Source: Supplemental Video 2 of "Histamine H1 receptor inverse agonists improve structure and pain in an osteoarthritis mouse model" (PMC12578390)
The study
The authors look for drugs that activate FOXO transcription factors in cartilage cells (chondrocytes), as candidate osteoarthritis treatments. One drug they examine is cyproheptadine, an antihistamine that binds the histamine H1 receptor. They study it in cultured human cells and in a mouse osteoarthritis model, including its relation to calcium signalling.

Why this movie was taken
It is one of a pair of live recordings of TC28 chondrocytes stimulated with histamine (10 µM). Here the cells were pretreated with cyproheptadine (30 µM) for 1 hour; in the companion movie they were pretreated with DMSO, the solvent control. Green fluorescence reports intracellular calcium level; the text available does not name the indicator. Single panel, a field of many cells. Playback is 50x real speed; no clock or scale bar is visible in the frames seen, and the frame interval and the moment of histamine addition are not given.

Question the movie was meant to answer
Does intracellular calcium change in cyproheptadine-pretreated cells exposed to histamine and, if so, when, in which cells and by how much?

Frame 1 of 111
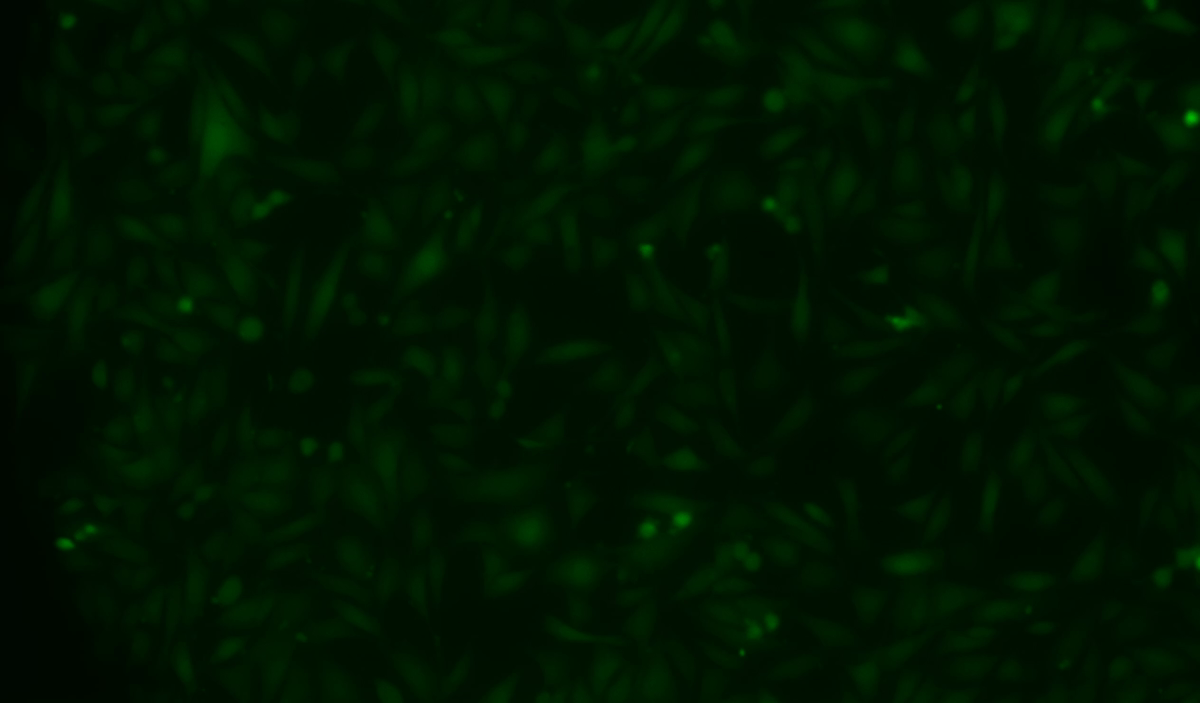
These TC28 chondrocytes, a human cartilage cell line, are being tested for whether they can still turn histamine into a calcium signal. In cells carrying the H1 receptor, histamine normally activates Gq and phospholipase C, which makes IP3. IP3 opens channels in the endoplasmic reticulum, so cytosolic calcium rises within seconds, and store-operated entry across the plasma membrane can then prolong the rise. Pumps return calcium to the store and out of the cell. Cyproheptadine occupies H1 and holds it inactive, so after an hour at 30 µM, well above its usual receptor affinity, most H1 signalling should be blocked. Any remaining rise would point to incomplete block or another route.

The cells now appear to be at a low calcium level: most spindle-shaped and polygonal, attached cells give only a dim, even indicator signal, and no group stands out as responding. A few small rounded cells and one large spread cell are brighter. The rounded cells are probably loosely attached, dividing or stressed, and their thickness or dye load could account for the signal as well as raised calcium. A single frame cannot separate these, nor show whether histamine is already present, so this serves as the reference for later change.

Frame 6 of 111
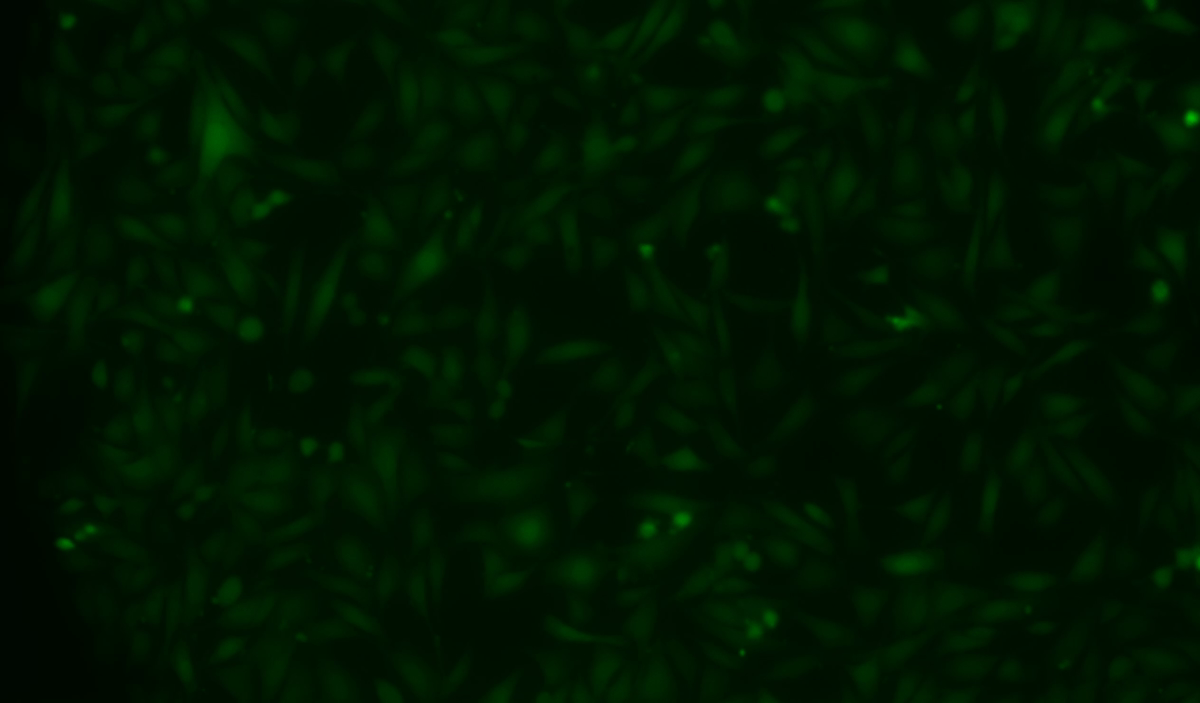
The chondrocyte population stays near resting calcium, with no abrupt synchronous rise and no wave passing between neighbours. The large spread cell is the exception: its indicator signal climbs smoothly across the whole cell body, by nearly a third over these frames. The surrounding spindle-shaped cells also brighten together, but only by roughly a tenth. A similar small early drift appears in the companion recordings, including cells given only DMSO, so the shared part probably comes from the recording conditions rather than from histamine or the drug.

The large cell's extra rise is confined to it. A slow rise in one cell looks more like a spontaneous calcium fluctuation, with slight release from the store or entry across the plasma membrane, than the abrupt, shared peak expected if histamine were driving IP3 production through unblocked H1 receptors. Spontaneous calcium signals are known in resting human chondrocytes (PMC5719003).

The quiet majority fits H1 block, but would look the same if histamine has not yet been added. The DMSO-pretreated companion is equally quiet at this stage, so this interval is probably baseline. The bright rounded cells show no abrupt rise of their own.

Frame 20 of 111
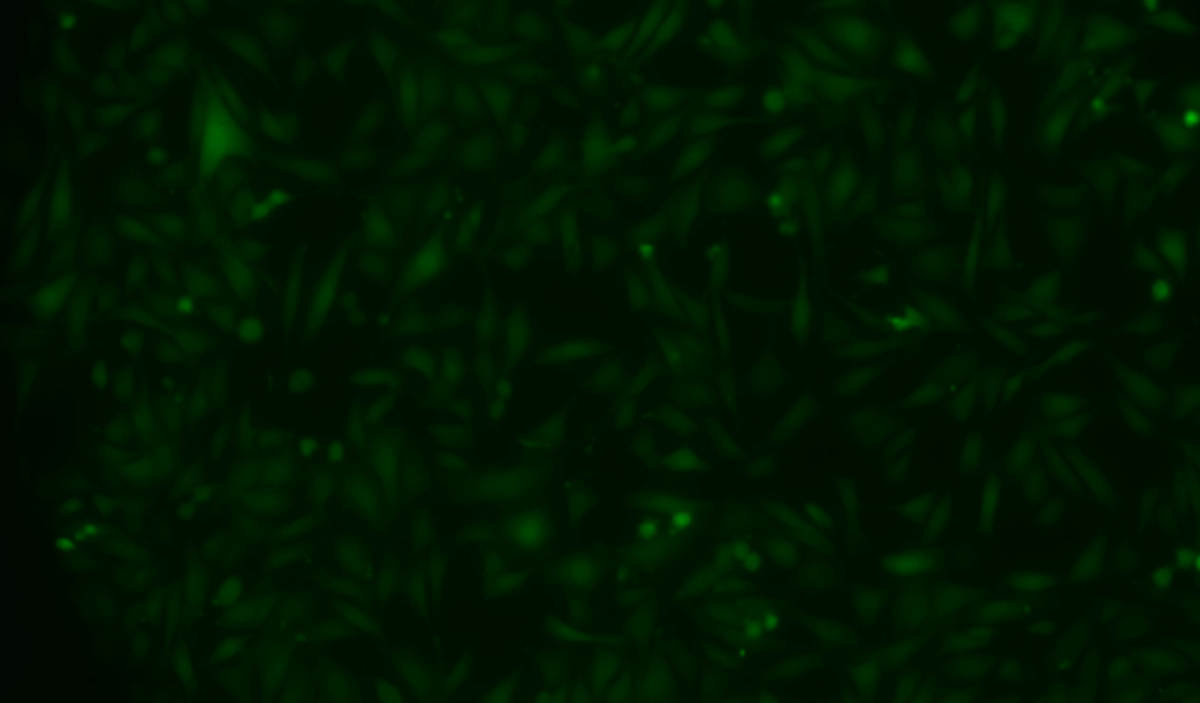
The chondrocytes stay silent through what is probably the histamine challenge. At frame 13 a loose cell or fragment sweeps through the dish and other loose cells jump, as a puff of liquid would make them do. The DMSO-pretreated companion is disturbed in the same way one frame earlier, and its cells then brighten almost together, typically more than threefold by frame 15. Here no spindle-shaped or polygonal cell fires after the disturbance: between frames 12 and 16 the typical cell changes by under 2%. Histamine's H1–Gq–IP3 signal is therefore probably failing before it releases calcium from the endoplasmic reticulum, as expected if cyproheptadine holds H1 inactive.

The large spread cell goes on climbing to a peak at about frames 13 to 15, roughly one and a half times its starting signal, then begins to fall. Its rise started well before the liquid moved, so histamine is an unlikely cause. A slow spontaneous calcium elevation fits better than thickness or dye load, which should not rise and turn over in one cell of unchanged outline.

The gentle brightening shared by all cells also turns over here. It does so in cells given only DMSO too, so it is probably not a histamine response. The attached cells keep their indicator and shape, which argues against widespread membrane leakage.

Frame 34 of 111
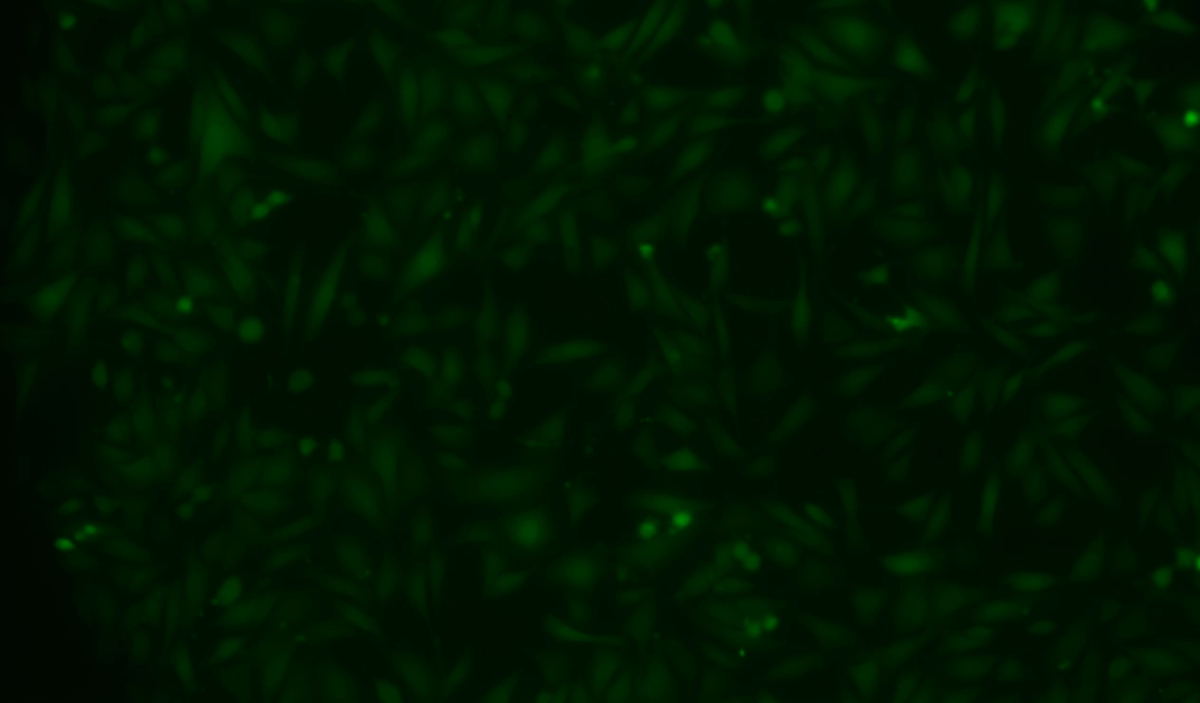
The large spread cell is now bringing its calcium back down. Its indicator signal fades progressively across the whole cell body, losing about 40% over this interval, while its outline stays the same and the spindle-shaped cells around it dim by only about a tenth. It is still clearly brighter than its neighbours. Thickness or dye load alone cannot explain a signal that rose to a peak and is now falling, so this cell probably had a slow calcium elevation.

Calcium pumps of the endoplasmic reticulum and plasma membrane are probably now outpacing release and entry. Bleaching should dim its neighbours as strongly. Dye leaking from this one cell would not explain the earlier rise, but could contribute to the fall.

A couple of small rounded cells also dim more than the rest, which could be calcium recovery, dye loss or a change of shape in loosely attached cells. The rest of the population remains at rest, with no shared peak or spread between neighbours, so the event looks cell-autonomous. In the DMSO-pretreated companion this same stretch holds the decay of a large shared response; the pretreated cells have nothing to recover from, which strengthens the case for a block upstream of store release.

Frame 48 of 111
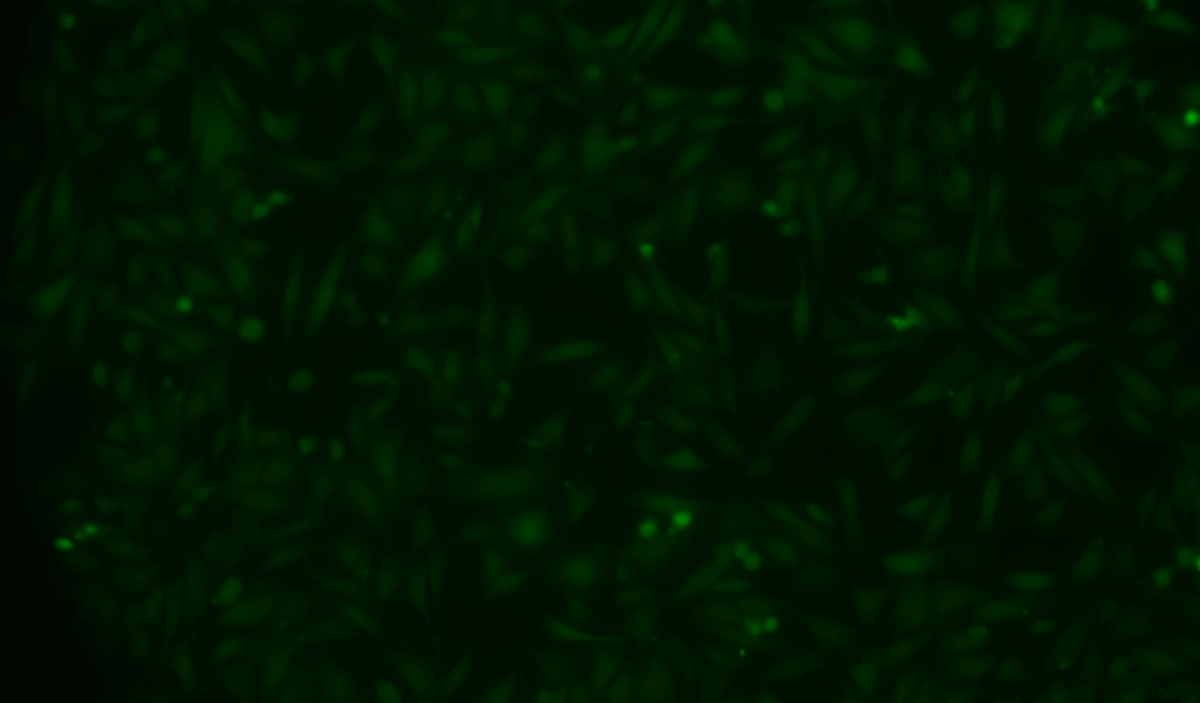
The large spread chondrocyte continues its return toward resting calcium. Its indicator signal loses about another 30%, ever more slowly, while its outline is unchanged. It has not yet levelled off and remains about twice as bright as its typical neighbour. A decline that slows as it nears the neighbours' level fits calcium pumps restoring the balance between removal and leak. A suddenly ruptured membrane would probably empty the cell faster and further, although slow dye loss cannot be excluded. The slow decay, with no second peak, also differs from the repeated spikes that IP3-driven store release often produces in other cells.

The attached spindle-shaped and polygonal cells stay at rest, and the adjoining cells show no rise as this one recovers, so the event still looks confined to one cell. The population dims by only about 6%, probably mild bleaching. Two neighbouring rounded cells fade faster than that, which could be local calcium recovery, dye loss or early spreading.

No shared histamine-like response has appeared, although the liquid movement and the companion's timing suggest that histamine arrived many frames ago. A delayed first response is becoming unlikely, and H1 block remains the simplest explanation.

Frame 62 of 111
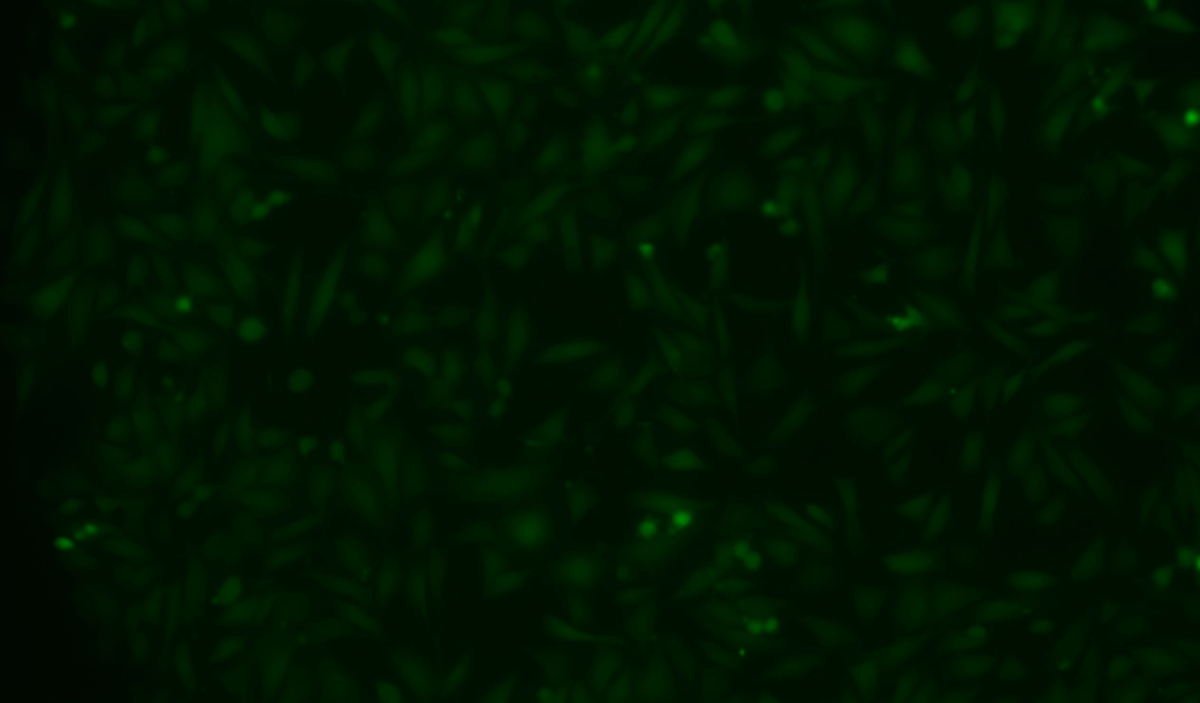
The chondrocytes remain at resting calcium: no spindle-shaped, polygonal or rounded cell shows a transient, and nothing passes between neighbours. The large spread cell goes on fading, by about a sixth, but still with no second rise. That favours a single episode over the repeated release and refilling of the endoplasmic reticulum store seen in oscillating cells. The two rounded cells that were already fading put out small points at their edges and dim further, as cells would if they were beginning to spread and thin.

The silence is not a property of the cell line. In the DMSO-pretreated companion nearly every cell answers histamine, so TC28 cells carry working receptors and filled stores, and the pretreatment is what differs. The store itself may still matter. In another companion, thapsigargin, which blocks the store's calcium pump, still raises calcium in cyproheptadine-pretreated cells, but much less than after DMSO. The drugged cells therefore keep some releasable calcium, yet a smaller store or weaker entry could add to H1 block. Cyproheptadine also acts on serotonin and muscarinic receptors and on some calcium channels in other cells (PMC3402501), so silence does not by itself single out H1.

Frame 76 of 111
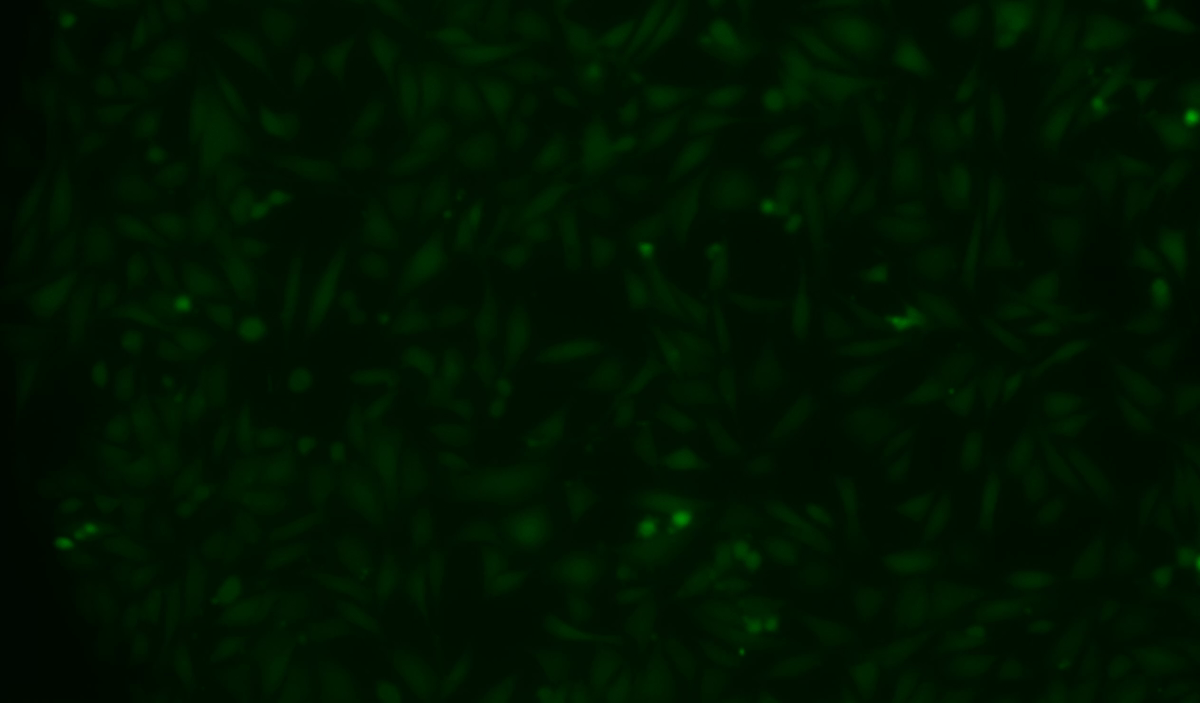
The chondrocytes stay at resting calcium: the spindle-shaped and polygonal cells show no transient, and the large spread cell's fade is levelling off, leaving it only modestly brighter than its neighbours, with no second rise. The main trend is a slight dimming, about 6% over this interval, shared by attached and rounded cells alike. This is probably indicator bleaching rather than calcium falling in every cell at once, although a small common drop cannot be excluded.

A few rounded cells shift slightly or lose a little brightness while attached cells keep their places, which supports loose attachment rather than a calcium response.

About two-thirds of the recording has now passed without a shared rise. Unblocked H1 signalling usually gives an early peak within seconds, often followed by a plateau or oscillations. The DMSO-pretreated companion shows both the peak and a lasting small elevation at this stage, and the drugged cells show neither. That fits H1 block across the whole course of the response, not merely a slowed onset.

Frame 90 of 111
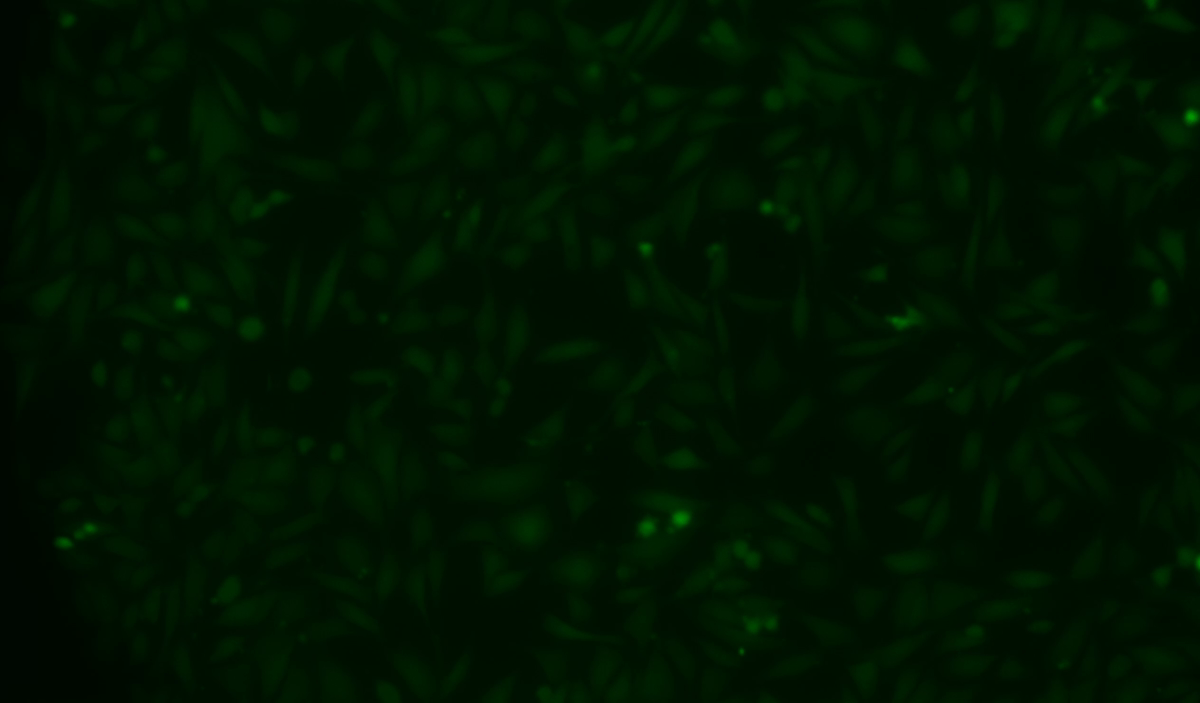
The chondrocytes did not visibly change their calcium. Spindle-shaped and polygonal cells hold their resting signal apart from slight dimming, the large spread cell has levelled off a little brighter than most of its neighbours, and the bright rounded cells do not flare.

The continued quiet argues against a slow, creeping calcium rise as well as a sharp one. If stores were emptying now, store-operated entry would probably lift the signal gradually across many cells, and none shows this. The test is a fair one, because thapsigargin produces just such a slow shared rise in drug-pretreated cells of a companion recording. Cells losing control of calcium under 30 µM drug would also be expected to brighten, then leak dye, yet the attached cells keep their outlines and signal. Small rises below the indicator's sensitivity could still be missed.

Cyproheptadine added during another companion recording does raise calcium slowly and temporarily in most cells. If the same happened here, it was over within the hour of pretreatment, and the cells now sit at a steady level. The pattern remains what H1 block would produce, with the large cell's early slow episode still the only clear calcium-like change.

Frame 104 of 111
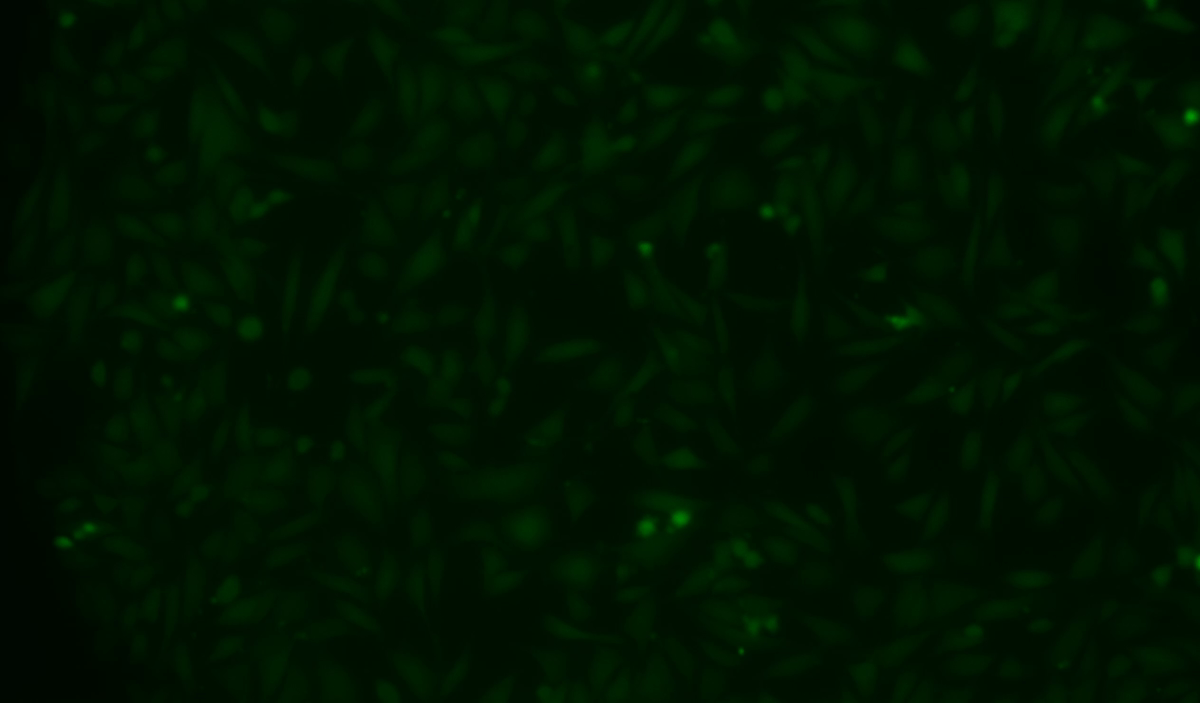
The chondrocytes again did not visibly change their calcium. Attached spindle-shaped and polygonal cells keep their dim resting signal, the large spread cell shows no second rise, and the bright rounded cells stay steady, apart from small drifts without flaring, as loosely held cells would make. One attached cell beside the large one becomes more lopsided: one end keeps its signal while the other dims. Local thinning or overlap explains this at least as well as local calcium.

With only a few frames left, no shared peak has followed the liquid movement that probably marked histamine's arrival. Rapid receptor desensitisation is a poor explanation, because it normally follows a first peak. Failure at or before the store-release step fits better. H1 block is the likeliest cause: cyproheptadine binds human H1 at sub-nanomolar levels in other work (PMC13494103), so at 30 µM it should outcompete 10 µM histamine if it remains in the medium. The DMSO-pretreated companion, where nearly every cell responded, supports assigning the silence to the pretreatment. A reduced releasable store could contribute, since the drug also shrinks the thapsigargin response.

The large cell's slow episode remains the only clear calcium-like change.

